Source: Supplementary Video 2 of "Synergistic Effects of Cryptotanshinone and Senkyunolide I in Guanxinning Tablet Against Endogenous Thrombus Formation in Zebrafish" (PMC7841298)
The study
The authors use living zebrafish embryos to test how a herbal tablet (Guanxinning), its two source herbs and single compounds affect blood circulation after exposure to phenylhydrazine (PHZ), a chemical that causes oxidative damage.

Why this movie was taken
It is the PHZ-stimulated condition without a protecting drug, to be compared with an untreated embryo and with drug-protected embryos. The fish is Tg(LCR:eGFP), whose red blood cells carry green fluorescent protein. Embryos were raised in PTU to block pigment, given PHZ (0.75 µM) from 84 h after fertilization for 12 h, then anaesthetised in Tricaine and filmed on an inverted fluorescence microscope. Single panel, one fish, green channel only. The methods give 50 frames per second; the file has 50 frames, so probably about 1 s, but no clock is printed. No scale bar.

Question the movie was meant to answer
Where are the labelled red blood cells in a PHZ-treated embryo, and how, if at all, do they move?

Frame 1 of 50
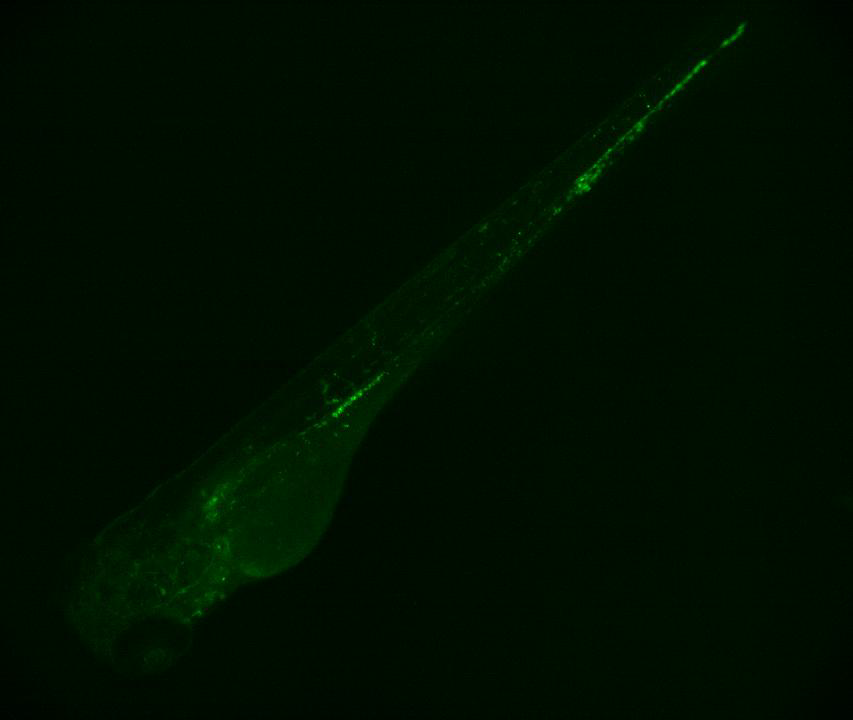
This roughly four-day-old zebrafish has a closed circulation: the two-chambered heart, lying between the eye and the yolk, normally pumps blood through the gill arch arteries into the dorsal aorta. Blood runs down the trunk to the tail, turns into the caudal vein, and returns through the cardinal veins to the heart. The globin control region drives eGFP in red cells, so the signal reports where these cells are, while plasma and vessel walls remain unlabelled. In other work, phenylhydrazine oxidises haemoglobin and damages red-cell membranes; damaged cells can lyse, stick together or to endothelium, and favour thrombosis. The movie tests whether the remaining cells still circulate.

At this moment the red cells are distributed very unevenly. They crowd into a nearly continuous file along the tail's axial vessels, with a clump partway along, and into another short file in the trunk above the back of the yolk. Between these, the axial vessels hold only scattered cells, and the heart region contains small patches rather than a well-filled chamber. This fits blood pooling or clotting in the periphery with little returning to the heart, and possibly haemolysis too. One frame cannot separate stalled cells from slowly moving ones, and weak signal near the heart may partly reflect depth and focus.

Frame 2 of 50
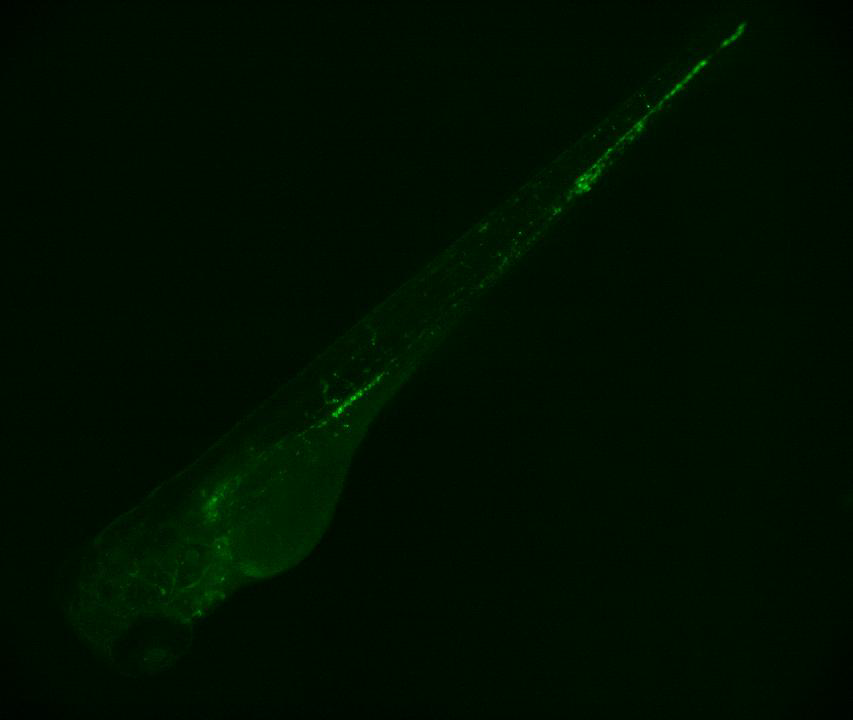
Blood is already moving in the trunk, past red cells that are held in place. Between these two frames the sparse cells in the cardinal vein shift toward the head by a few cell lengths, and those in the middle of the dorsal aorta shift a similar distance toward the tail. These are the normal directions, so some drive from the heart still reaches the trunk. Farther back, near the tail clump, aortic cells hardly advance.

The cells packed in the tail and in the trunk file above the back of the yolk do not advance. The beads keep their order and spacing, as do the small branch dorsal to the file and the tail clump. Sticking, clotting or residence outside the stream would all look like this.

Between the eye and the yolk, faint patches in the heart region and streaks near the gill arches also change. One step is too short to show whether that is a heartbeat.

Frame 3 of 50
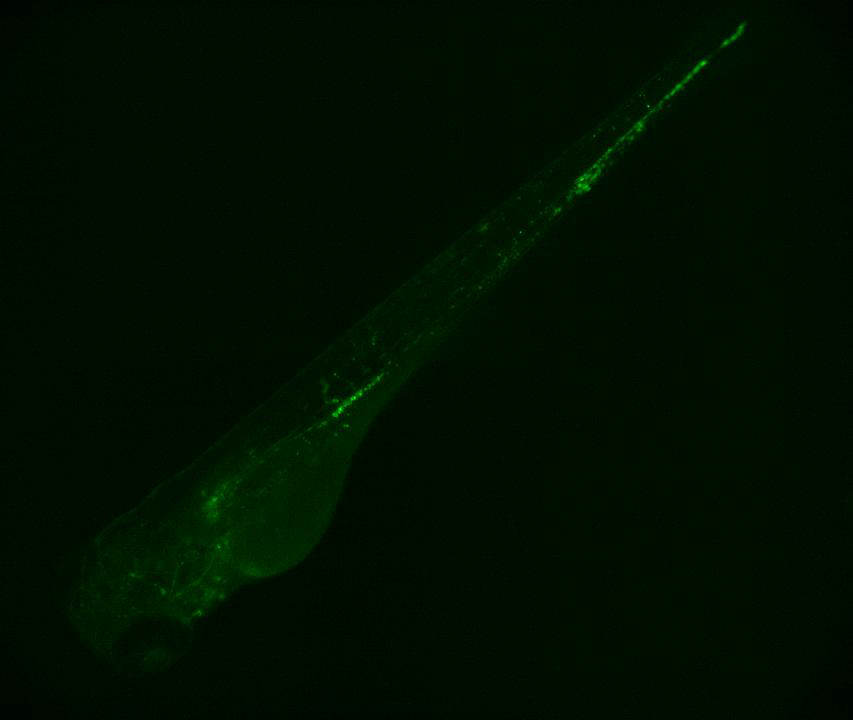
The two-way trunk circulation continues for a second step. Cells seen in the cardinal vein have advanced again toward the head, and cells in the aorta again toward the tail. The same cells can be recognised from frame to frame in the vein, which is what separates true flow from flicker or compression in so dim a signal. The moving cells are few and widely spaced, so each can be seen alone; either most red cells are held elsewhere or some have been lost.

The bead-like file above the back of the yolk, the branch dorsal to it and the tail clump keep their order and spacing. Venous cells slip headward along the dorsal edge of the trunk file, so the file does not close the vein. It probably lies against the vein's ventral wall or in a small neighbouring vessel.

Patches in the heart region change shape, and two thin streaks beneath the ear become clearer, probably head or gill arch vessels carrying a few cells. No complete heartbeat has passed yet.

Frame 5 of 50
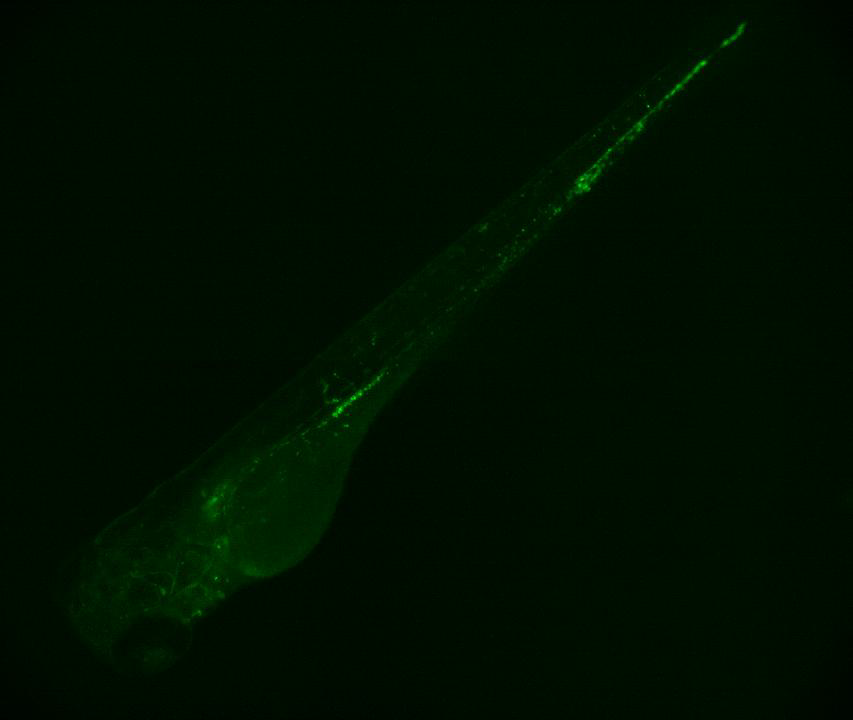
The aorta appears to receive a push. Cells in its front and middle parts move about nine pixels per frame over these two frames, faster than in the first steps, roughly one per cent of the visible body length each frame. The vein's return stream toward the head is slower and steadier. A pulsed artery and a smoother vein are what a working heart would produce.

The heart region fits this: a spot at its dorsal side, between eye and yolk, brightens step by step to frame 5, as if labelled cells were gathering in a chamber. The weak signal suggests that few red cells fill it. One rise does not yet establish a rhythm.

The aortic push fades toward the tail. A bright cell in the aorta's last open stretch, just ahead of the tail clump, moves only about a cell length over the same two frames. The trunk file, its dorsal branch and the tail clump still do not move, so pressure from the heart reaches the trunk but does not shift the packed tail cells.

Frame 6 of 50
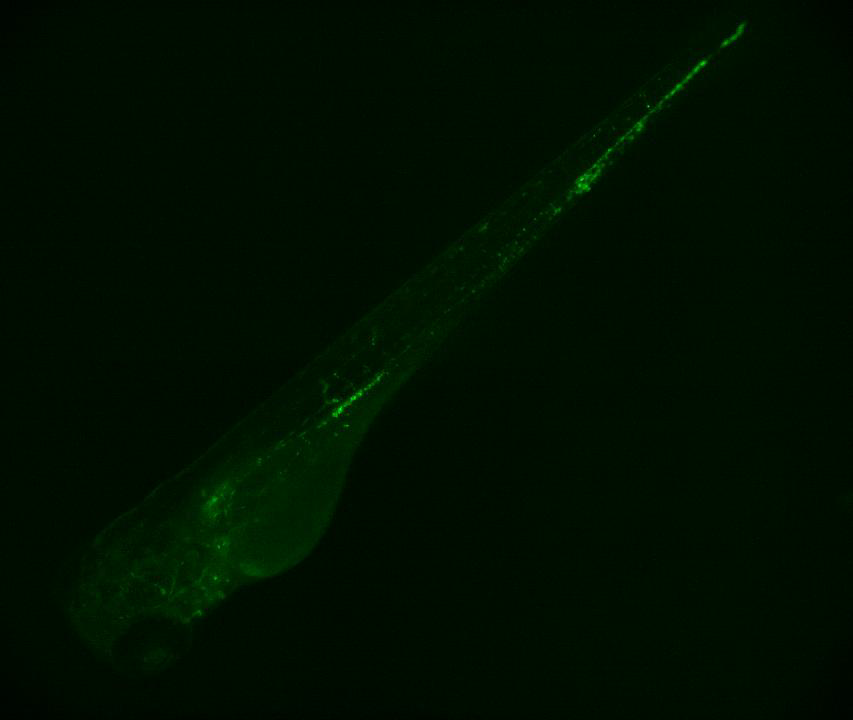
The heart region now changes in a way that fits a beat. The dorsal spot that had brightened dims abruptly, while a compact spot ventral to it becomes brighter. Cells passing from one part of the heart to the next would produce this hand-over, as would wall movement carrying labelled cells through focus. The chambers themselves cannot be told apart here because so few red cells fill them.

In the trunk, aortic cells move on toward the tail and venous cells toward the head. Some also travel through an intersegmental vessel between them, climbing from the aorta and passing into the longitudinal vessel along the back. Blood can therefore return to the vein without going around the tail tip.

The file above the back of the yolk, its dorsal branch and the tail clump keep the same cell order. With moving blood beside the trunk file, low driving pressure alone explains its stillness poorly; adhesion, trapping or cells resident in the tissue fit better.

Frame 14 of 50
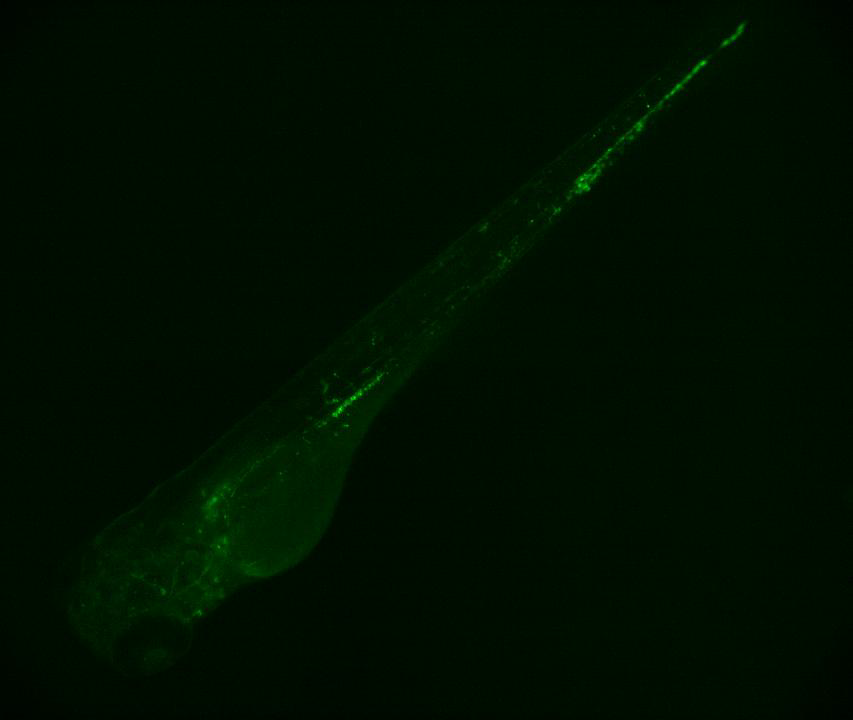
The heart is beating: the dorsal spot in the heart region peaks at frames 5 and 10, and the ventral spot one frame later each time, at 6 and 11. At 50 frames per second this would be about 600 beats per minute, far above the 162 reported for wild-type embryos at two days (PMC10721208). The file therefore probably runs nearer 10-15 frames per second, and these eight frames cover more than one beat rather than 160 ms.

Each beat drives sparse cells down the aorta, and others return headward in the vein. One venous cell covers about three per cent of the visible body length in this interval. A bright cell in the aorta just ahead of the tail clump moves about half as far, also without reversing.

The trunk file, its dorsal branch and the tail clump keep their cell order through these beats. Some fixed tail cells could be erythroid precursors in the caudal haematopoietic tissue, a site of developing blood, but the packed straight file beyond the clump continues the line of the aorta and looks like blood held in the artery.

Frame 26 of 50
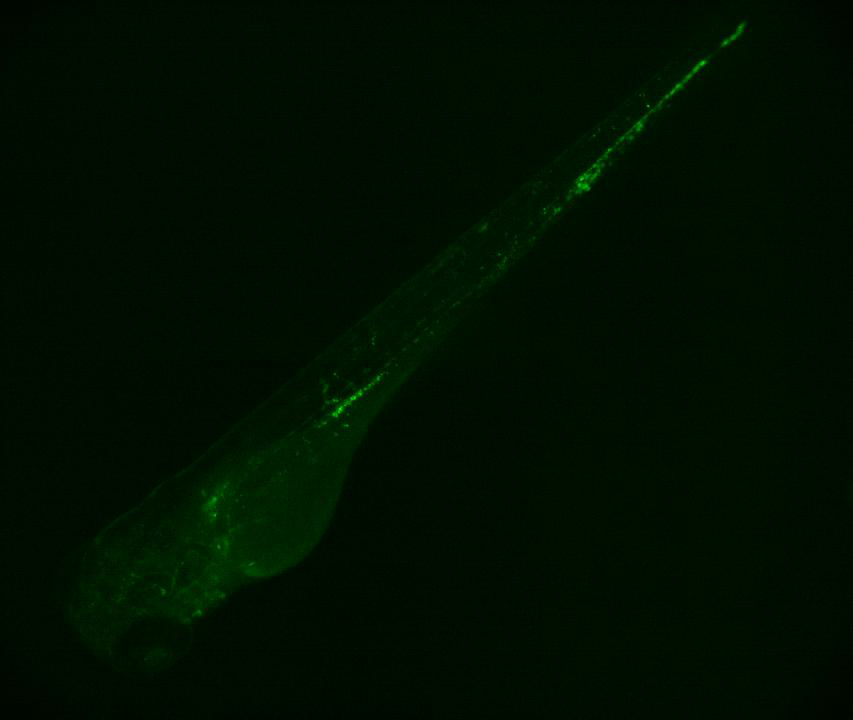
The aorta carries blood toward the tail but loses speed on the way. Over these twelve frames, a little over two beats, one cell in its middle stretch travels about seven per cent of the visible body length, while the bright cell just ahead of the tail clump travels about two. Blood leaving through intersegmental vessels along the way would explain this, and cells are seen descending one of these vessels toward the caudal vein beside the artery's last open stretch. The vein in turn moves faster as it nears the trunk, as if gathering these returns.

The heart keeps its rhythm, with the dorsal spot peaking again at frames 15, 20 and 25. Near it, the short bright streak at the front of the yolk is a cell entering a vessel that loops over the yolk. Behind the ear, a single cell moves dorsally into the persistent patch by about frame 17 and then slows to a crawl.

The trunk file, its dorsal branch and the tail clump keep their order and gain no obvious cells.

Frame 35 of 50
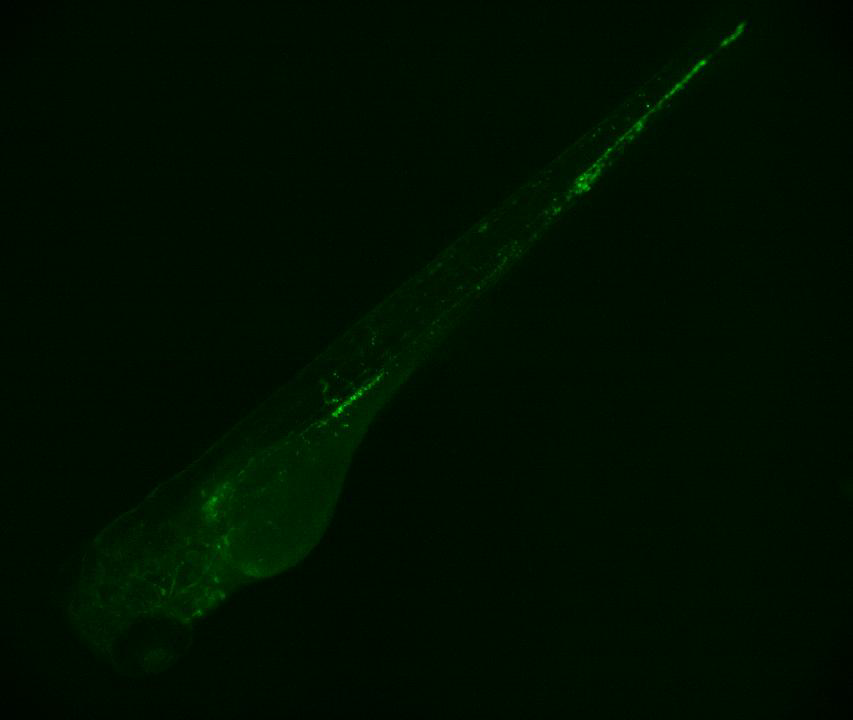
Free red cells keep circulating through a shortened circuit, and nothing packed has been released. Over nine frames, nearly two beats, the same mid-aortic cell advances another six per cent of the visible body length toward the tail, while the bright cell ahead of the clump moves on by under two. Venous cells stream headward beside the trunk file.

The short streak at the front of the yolk has gone because that cell has travelled on: it follows the loop over the yolk surface and is now more than halfway around it toward the loop's dorsal end. The cell that had slowed in the patch behind the ear shifts a little farther dorsally around frames 28-32, then fades from view, while most of the patch stays fixed. Slow passage through a wide or side vessel would fit.

The heart-region spots brighten again near frames 29-31 and 34-36, still about five frames apart, so the heart beats regularly although its chambers look poorly filled. Pumping strength cannot be judged from so few cells.

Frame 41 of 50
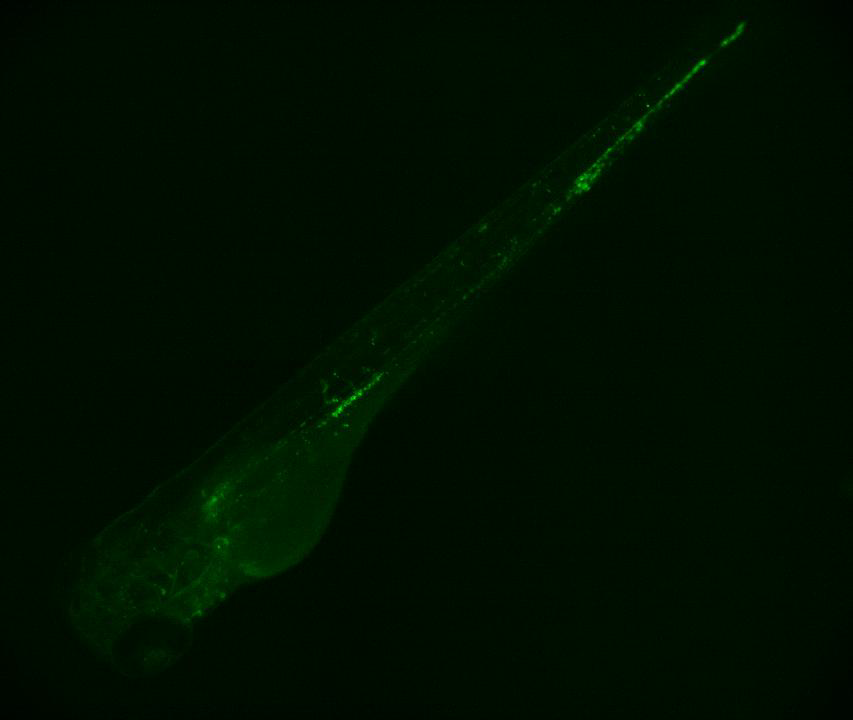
The aorta's open stretch ends at the tail clump, and blood turns back there. The bright cell that has been approaching the clump reaches the end of this stretch around frame 39 and turns dorsally into an intersegmental vessel instead of continuing into the packed tail. The trunk file, its dorsal branch and the clump neither shorten nor visibly gain cells, so the tail is bypassed rather than slowly filled.

The front of the aorta still receives strong pushes. A newly arrived bright cell covers about seven per cent of the visible body length in the five frames from 36 to 41, about one beat. The thinner line and separate spots along this path are therefore passing cells, blurred when they are fastest.

The cell on the yolk loop nears the loop's dorsal end, beside the patch with the persistent spot. Its arrival may contribute to the patch's rounder outline, although wall movement could too. The heart-region spots peak again at frames 39 and 41, keeping the same rhythm, while some fixed spots there do not follow it.

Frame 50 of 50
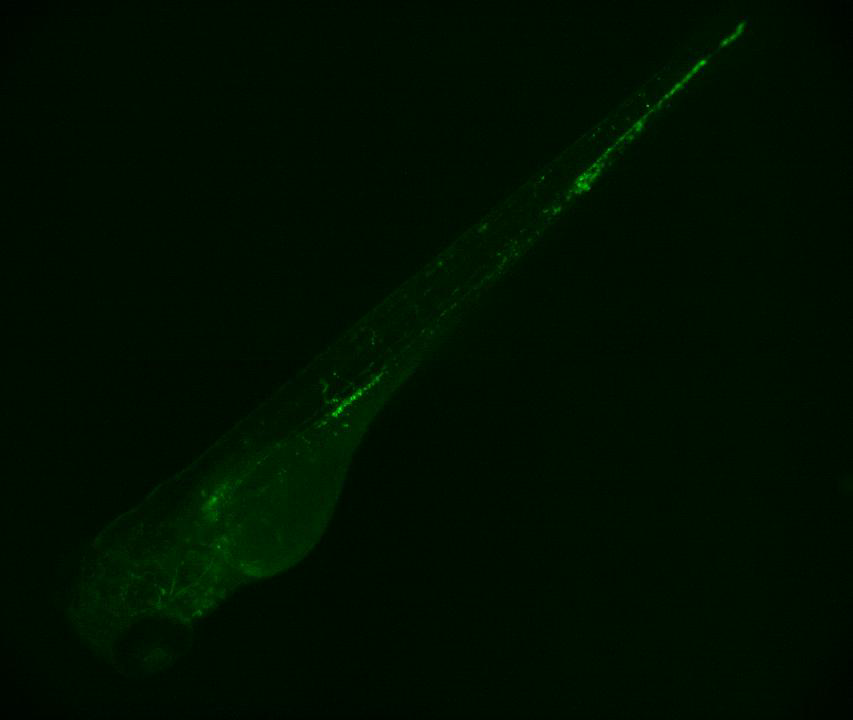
The embryo ends the clip with a beating heart and a trunk circulation that bypasses its tail. Over these nine frames the bright cell that turned off the aorta climbs the intersegmental vessel to the back, while other cells descend the next one toward the caudal vein. The cell that entered the front of the aorta continues tailward and slows, and venous cells keep returning headward.

The short streak reappears at the front of the yolk at about frame 46 because a second cell enters the same loop. By frame 50 it has moved along the route taken by the first, so this is a used channel rather than a fixed structure. The heart-region spots peak again at frames 45 and 46.

The trunk file, its dorsal branch and the tail clump keep their bead order. They have now done so through about ten beats, probably 3-5 s at two to three beats per second, so a pause between beats cannot explain them. Adhesion or clotting after PHZ would fit, but the movie does not show which.

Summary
The heart of this PHZ-treated embryo is beating and a thin circulation runs through the trunk, but the tail is bypassed. Spots in the heart region brighten about every five frames, about ten times in the clip. At two to three beats per second the clip lasts probably 3-5 s, not 1 s. Sparse red cells travel tailward in the aorta, in pulses at the same rhythm, and headward in the vein, more steadily. Mean aortic speed falls from about 4% of the visible body length per beat in the trunk to under 1% just ahead of the tail clump. There the open artery ends: a bright cell followed from frame 1 turns dorsally at about frame 39 into an intersegmental vessel, and other cells descend the next one toward the vein. Beyond this point the packed tail cells never move. The trunk file above the back of the yolk and its dorsal branch also stay fixed, while venous cells pass along the file's dorsal edge. On the yolk, two cells enter the same vessel loop, near frames 25 and 46.

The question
The movie answers it well. Most bright cells are held in the tail and the trunk file; a sparse set circulates in the normal directions and can be followed cell by cell. Heartbeat and direction are established; absolute speed is not, because no clock or scale is printed and 50 frames per second would imply about 600 beats per minute. In the untreated embryo of Video 1, by comparison, the heart and axial vessels are well filled, flow reaches the tail tip, and most intersegmental vessels carry cells; here only a few do. With one fish per condition, this fits a PHZ effect but does not prove it. Other work reports caudal vein thrombosis after PHZ, with phosphatidylserine exposure on red cells (PMC8594921). Adhesion, clotting and haemolysis are not reported by this marker.

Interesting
First, the packed straight file beyond the clump continues the line of the aorta, so the artery itself may be plugged, with the clump ventral to it in the caudal vein or haematopoietic tissue. Confidence in the shunt ahead of it is high, in the cause low; unlabelled plasma may still pass. An endothelial reporter with a plasma dye, a thrombocyte reporter and fibrin labelling would separate plug, adhesion and resident precursors.

Second, the trunk file stays still beside a flowing vein. Cells stuck to the ventral wall, or held in a small gut or side vessel, could explain it. Confidence that the file leaves the vein open is high; its exact vessel is uncertain. Confocal imaging with a vessel marker would test this.

Third, one cell moves dorsally into the patch behind the ear around frames 14-17, then creeps until about frame 32. A slow side vessel, wall adhesion, or cells collecting near the anterior kidney could explain it. Confidence in the movement is moderate, in the cause low. Vessel and kidney markers would help.

